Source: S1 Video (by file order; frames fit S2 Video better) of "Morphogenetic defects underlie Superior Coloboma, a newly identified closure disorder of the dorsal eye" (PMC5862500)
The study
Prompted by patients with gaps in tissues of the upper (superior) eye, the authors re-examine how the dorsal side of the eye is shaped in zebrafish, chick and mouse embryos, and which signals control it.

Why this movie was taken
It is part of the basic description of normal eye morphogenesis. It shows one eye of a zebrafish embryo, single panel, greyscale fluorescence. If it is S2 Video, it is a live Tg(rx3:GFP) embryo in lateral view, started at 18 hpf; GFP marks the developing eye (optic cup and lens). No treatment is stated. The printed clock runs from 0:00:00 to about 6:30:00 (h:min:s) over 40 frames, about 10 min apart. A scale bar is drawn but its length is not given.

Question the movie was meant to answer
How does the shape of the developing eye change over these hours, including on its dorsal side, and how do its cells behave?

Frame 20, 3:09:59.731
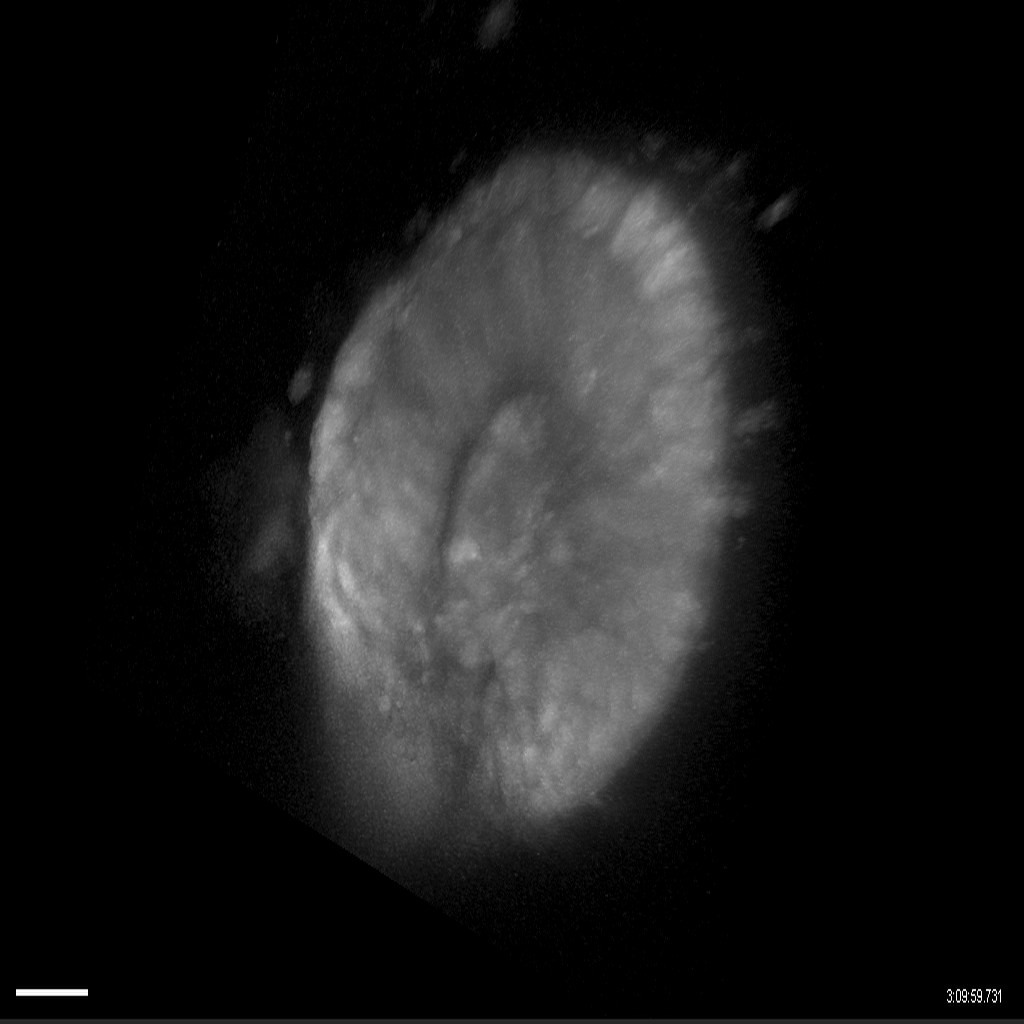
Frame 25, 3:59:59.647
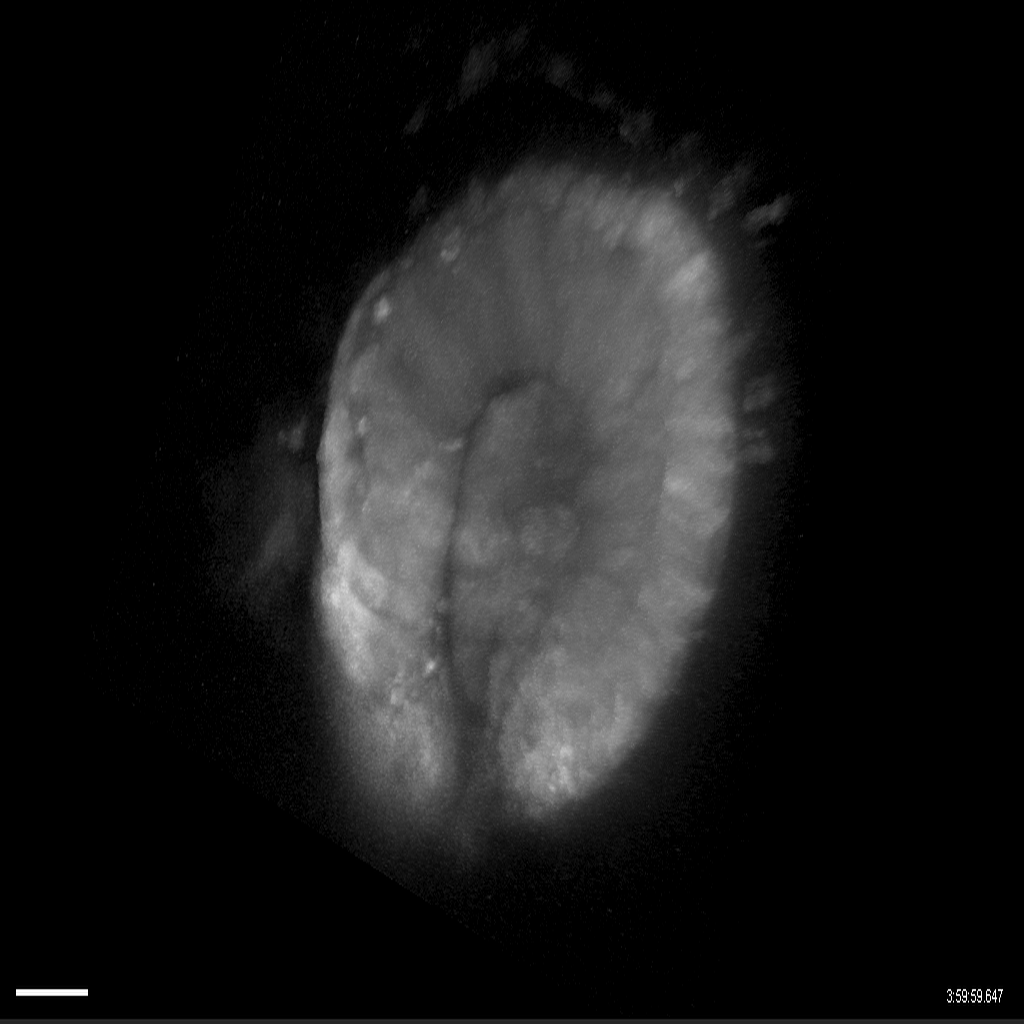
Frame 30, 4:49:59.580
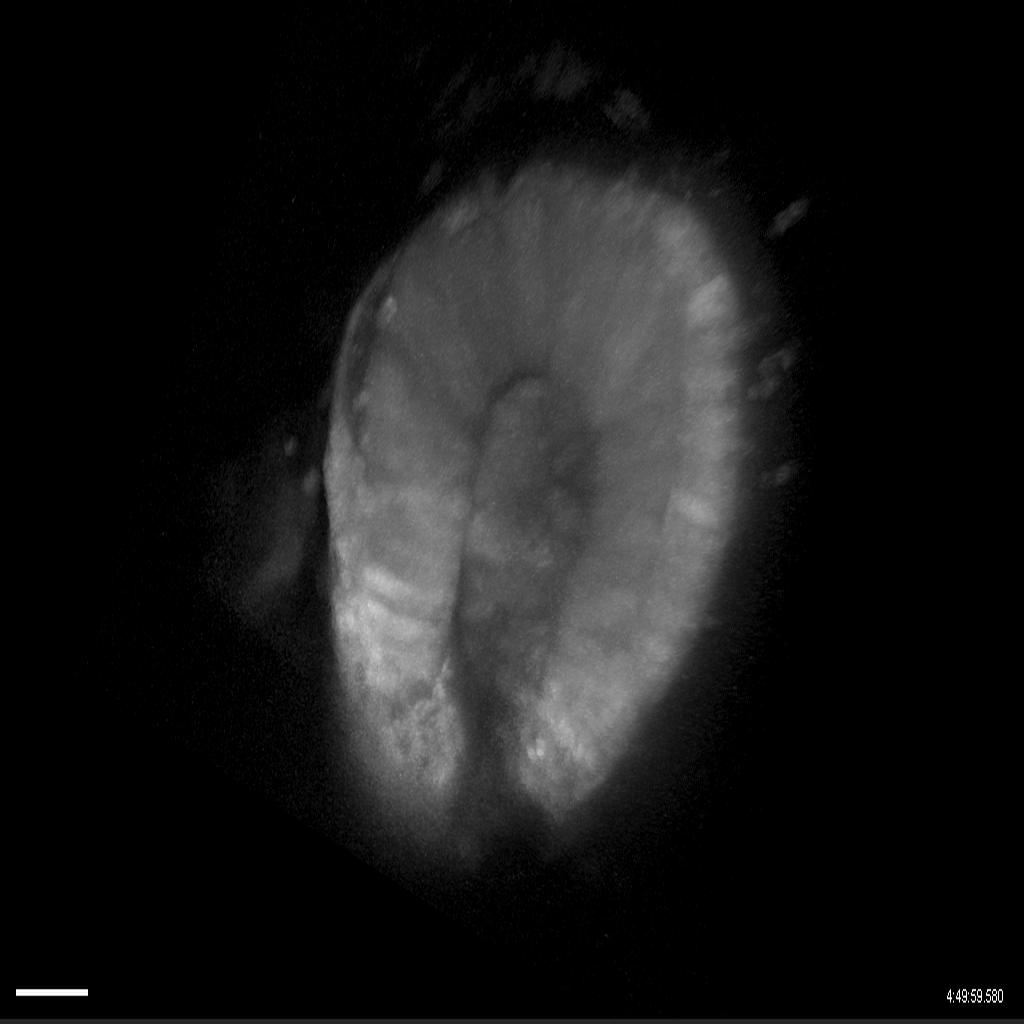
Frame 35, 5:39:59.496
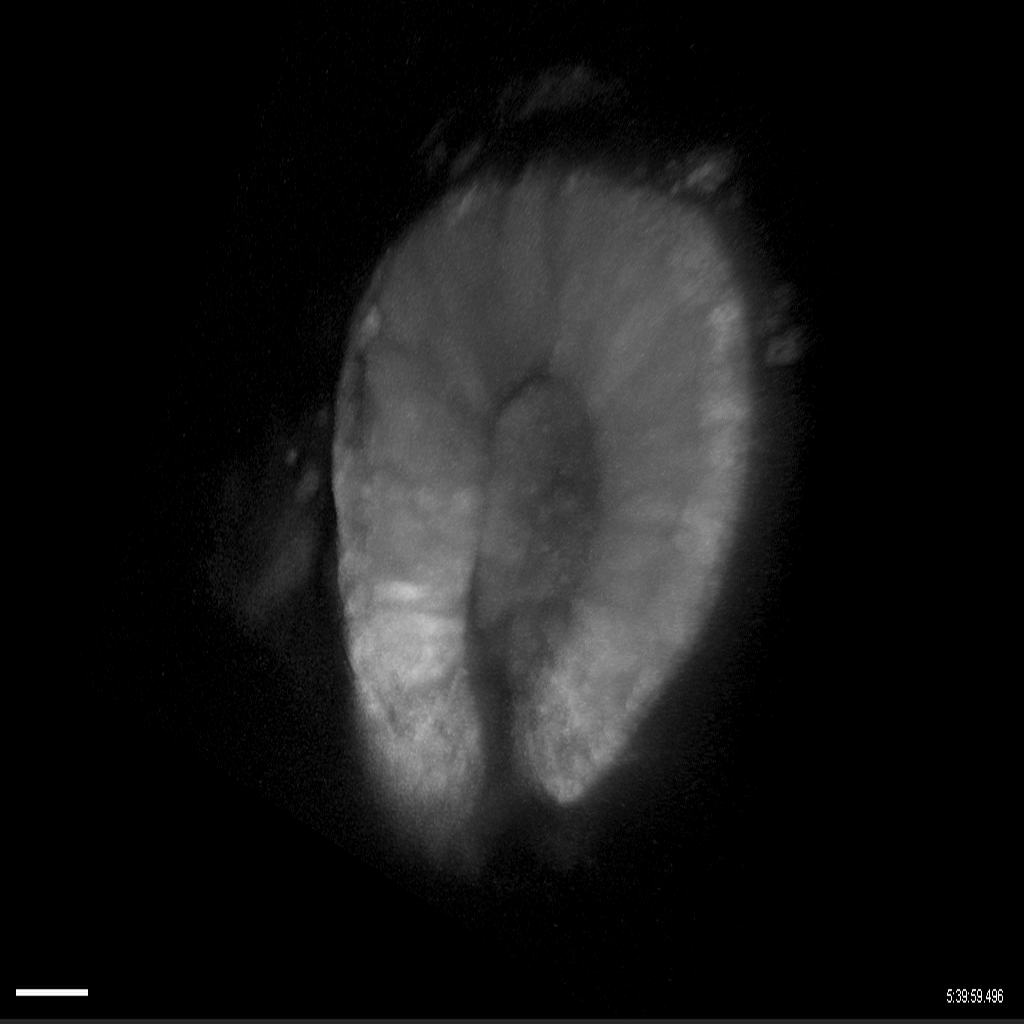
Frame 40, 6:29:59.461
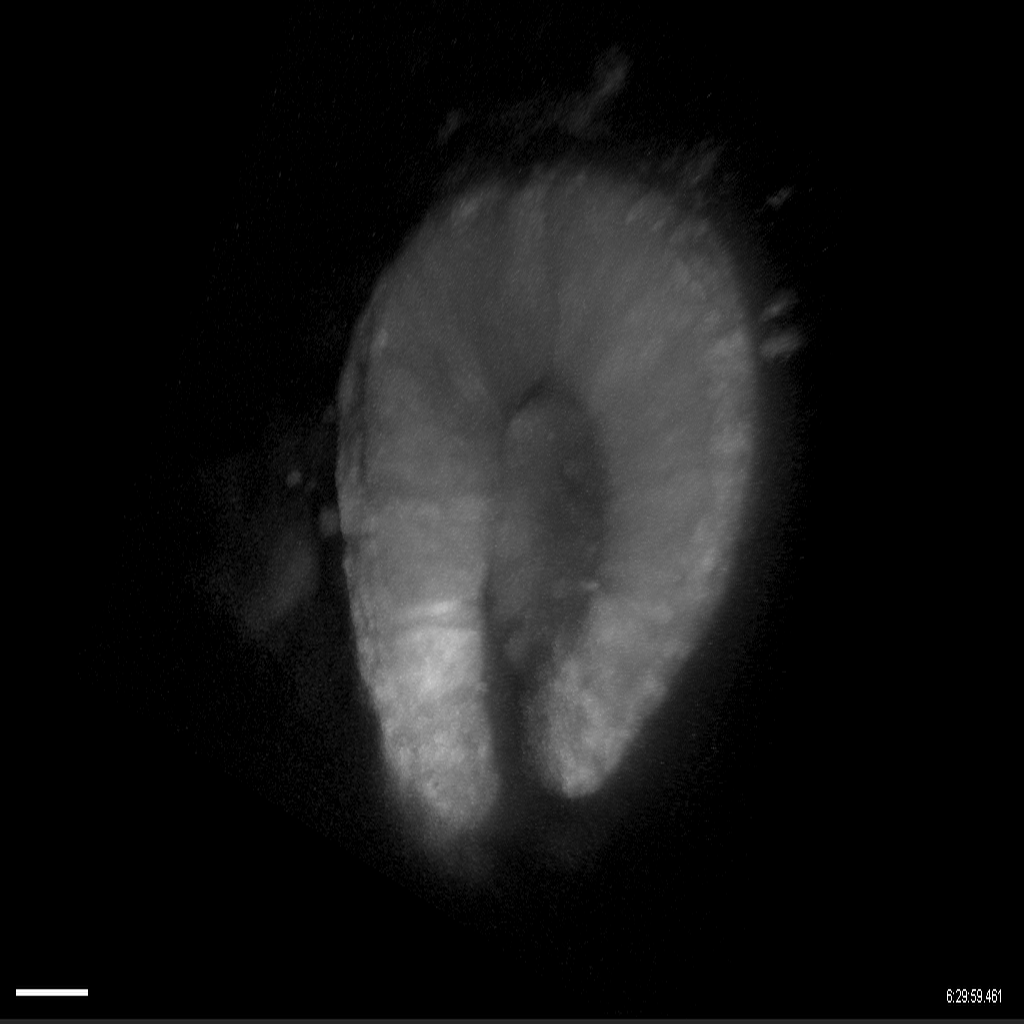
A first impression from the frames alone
A dorsal radial line is also a step in reporter brightness and ends at a peaked groove tip. Seen: one dark line in the dorsal fan stays in place for over an hour and a half. The retina on the flank side of it is dimmer than the retina on the other side. It reaches the central groove, whose rounded tip becomes more peaked near it. Its position is roughly opposite the fissure. Inference: a line that separates two sectors of different brightness is more likely a territory boundary or shallow furrow than a chance cell border. It is a better placed candidate for a transient dorsal furrow than the line from the flank notch, because it is nearly opposite the ventral fissure. Known: nasal and temporal retina are reported to form from separate flows meeting at dorsal and ventral poles. The notes mention the line but not the brightness step or the peaked tip.

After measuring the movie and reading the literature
Dark dorsal line in a fish embryo's eye
A fine dark line in the upper part of one zebrafish embryo's eye is real and lasts for hours, but several similar lines lie beside it, its brightness step is no larger than steps found elsewhere, and it may simply be part of the dorsal eye groove that the source paper already describes.

The claim that this line is a furrow or a territory boundary needs a depth view, a basement-membrane stain and nasal-temporal markers. None exists for this single projected eye. The one test that could be run, on the brightness step, came out against it.

Seen: in S2 Video, as the eye becomes a cup around the lens, a dark radial line crosses the dorsal retina. It is present in 10 of 10 frames from 31 to 40 in inner, middle and outer retina, 5-9% darker than its surroundings and steady to about one degree. It is older than stated, traceable to about frame 14, and sharpens late. It lies roughly opposite the ventral fissure.

It is not alone. Several other dark lines persist in 10 of 10 frames. Nor is its brightness step special. GFP rises smoothly across the dorsal retina. Beyond that slope, the inner retina has a small extra step in 10 of 10 frames, but 7 of 16 other angles have one as large; in middle and outer retina the change is smaller than the slope in 10 of 10 frames. The inner excess does turn positive between early and late frames, the one result in favour. The groove tip looks angular, but its measured turn did not increase, and another corner recurs.

The source paper describes a transient dorsal groove, the superior ocular sulcus, laminin-lined, aligned with the nasal-temporal marker border, narrow from 19-20 hpf and wide by 24 hpf. Its figures draw the lens space up to a point at the groove, and draw two edges opposite the fissure at 24 hpf. The stage, the position and a dim sector ending at our line fit one such edge. Against this, the line sharpens as the sulcus should grow shallow, no surface notch is seen there, and the authors' own GFP series marks the sulcus at a flank notch, leaving lines in the dorsal fan unmarked. This eye has a flank notch too. Yet in their series the sulcus is also opposite the fissure, so the placements cannot be reconciled without knowing eye side and tilt.

I give sulcus 45%, ordinary cell texture 45%, projection effect 10%: inference from one embryo. No other opened movie shows the raw GFP view, so the line's repeat is untested. If it is the sulcus, it is the paper's main result; PMC6395882 already ties the 'dorsal fissure' to the static dorsal pole. If not, it is texture. Reslicing the original stack through both lines would decide.

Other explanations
(1) Ordinary radial texture (cell border or dim cell column) on a broad GFP slope, the SOS being the flank line: about 45%. For: several dips equally persistent in 10 of 10 frames; unexceptional step; unmarked radial lines in the dorsal fan of S4 Fig; line present from about frame 14. Against: nearly opposite the fissure; late sharpening and inner excess that turns positive.
(2) Projection or illumination effect (fold, tilt, overlying cell): about 10%. For: Methods describe z-stacks shown as maximum or surface projections; the eye is tilted. Against: angle steady to about 1 deg while brightness falls. No evidence of saturation or splicing making it.
(3) Nasal-temporal border seen directly as different GFP levels: about 5%, counted inside the sulcus explanation; no marker is imaged.

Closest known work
PMC5862500 (source; opened): same reporter, stage, dorsal place and a groove with laminin and marker evidence; does not name this line or a step.
PMC6395882 (opened): the static dorsal pole of the bilateral flow causes the emerging 'dorsal fissure' (citing the source); no reporter step.
PMC4337729 (opened): separate nasal and temporal flows with static poles; no dorsal furrow in the passages read.
PMC4712879 (not opened; abstract only): early nasal-temporal patterning.
Left as new: only an undiagnosed dark line in one projected eye; nothing established.

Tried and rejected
Rejected: line as a late event (traced to about frame 14); a special brightness step (7 of 16 angles equal it inner, 11 of 16 middle; in the outer band 3 of 16, but the line's excess there is of opposite sign); progressive peaking. Inconclusive: free search for the flank line, which jumped between solutions; flank or dorsal line as SOS by comparison with S4 Fig, because eye side and orientation are unknown. First kymograph script failed.

